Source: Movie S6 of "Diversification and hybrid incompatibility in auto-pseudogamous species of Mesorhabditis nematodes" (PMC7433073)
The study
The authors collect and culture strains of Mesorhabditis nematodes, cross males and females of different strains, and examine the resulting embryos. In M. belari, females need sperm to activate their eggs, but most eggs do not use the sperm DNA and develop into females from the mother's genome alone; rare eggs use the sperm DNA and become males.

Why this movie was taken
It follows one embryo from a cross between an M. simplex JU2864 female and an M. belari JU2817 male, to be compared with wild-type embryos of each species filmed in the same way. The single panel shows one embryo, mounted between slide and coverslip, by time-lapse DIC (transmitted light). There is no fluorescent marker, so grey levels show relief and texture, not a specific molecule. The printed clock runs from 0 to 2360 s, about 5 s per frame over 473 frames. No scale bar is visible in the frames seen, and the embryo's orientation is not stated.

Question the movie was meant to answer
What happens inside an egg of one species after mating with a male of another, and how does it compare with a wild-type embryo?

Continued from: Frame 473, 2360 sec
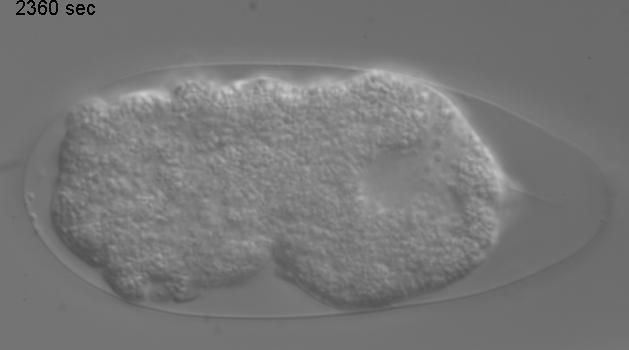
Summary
An activated nematode egg normally finishes meiosis, builds pronuclei, polarizes its cortex with actomyosin, then assembles a spindle and divides. This egg began that sequence but did not divide. Early on it ruffled all over. From about 55 s it showed one large, round interphase pronucleus near one end, intact with a nucleolus-like body at 580 s; meiosis itself was not seen. From about 580–620 s the cortex around the pronucleus became smooth, while the opposite end kept contracting, and the pronucleus moved about 5% of the egg's length toward the smooth end. The boundary formed a waist by 835 s, which moved toward the presumed anterior, fast until 970 s and slowly until about 1125 s. Anterior actomyosin flow, as in *C. elegans*, probably drove this. The waist later relaxed and re-formed repeatedly (1415–2345 s) without closing, so it behaved as pseudocleavage. The yolk-free nuclear region lost its round outline by 1220–1320 s, became an oblique band at 1515 s, filled partly with granules from about 1655 s, and shrank to less than half its 1125 s area while drifting about a tenth of the egg's length inward by 2360 s. Envelope breakdown with stalled mitosis is likely; a distorted nucleus is possible.

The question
After mating with the foreign male, this egg has an eggshell, a large pronucleus (580 s) and a polarized cortex (835–1120 s), consistent with activation. Up to that point it resembles the wild-type M. simplex embryos filmed for the same paper, which also ruffle, move the pronucleus to a smooth posterior end and pinch off an anterior lobe. It then departs from them. In the wild-type M. simplex embryo that uses only maternal DNA, an aster is visible beside the pronucleus, which moves back to the centre, becomes a two-aster spindle, and the egg cleaves about 21 minutes after posterior smoothing. The hybrid shows no asters, no centred spindle and no cleavage in about 29 minutes. I saw only one pronucleus, as in that embryo and unlike wild-type embryos that use the sperm DNA, where two pronuclei are plain and meet. However, sperm entry is not visible, DIC cannot show parental origin, and a second pronucleus could lie out of focus. A single embryo also cannot separate hybrid failure from slow development, mounting damage or chance; another hybrid from this cross, also filmed, burst through a defective eggshell, so outcomes vary.

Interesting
1. One smooth, presumably posterior domain forms around the only visible pronucleus (580–965 s), yet no aster is ever seen. *C. elegans* zygotes without centrosomes usually form two posterior domains, one at each pole (PMC6417861), so the single domain here mildly favours a local cue, perhaps a centrosome too weak to build a visible aster. The association is clear, the cause speculative. Staining for PAR proteins, centrosomes and DNA would test this.

2. Furrows keep forming and relaxing after the nucleus loses its round form (1315–2345 s). Wild-type M. simplex also ruffles during mitosis, so the furrowing itself is not abnormal; what is missing is the spindle that would fix one furrow in place. I am confident of the cycling, less so of the cause. Myosin, tubulin and histone markers would test it.

3. The yolk-free region stretches into a band (1515 s), opens to the cortex (1685–1950 s), then partly rounds again while shrinking (2230–2360 s), without visible division. A spindle without working poles could do this, as could cortical forces on a nucleus. The shape change is moderately certain, given focal shifts; the mechanism is unknown. Tubulin, lamin and DNA imaging in z-stacks, alongside wild type, would distinguish them.

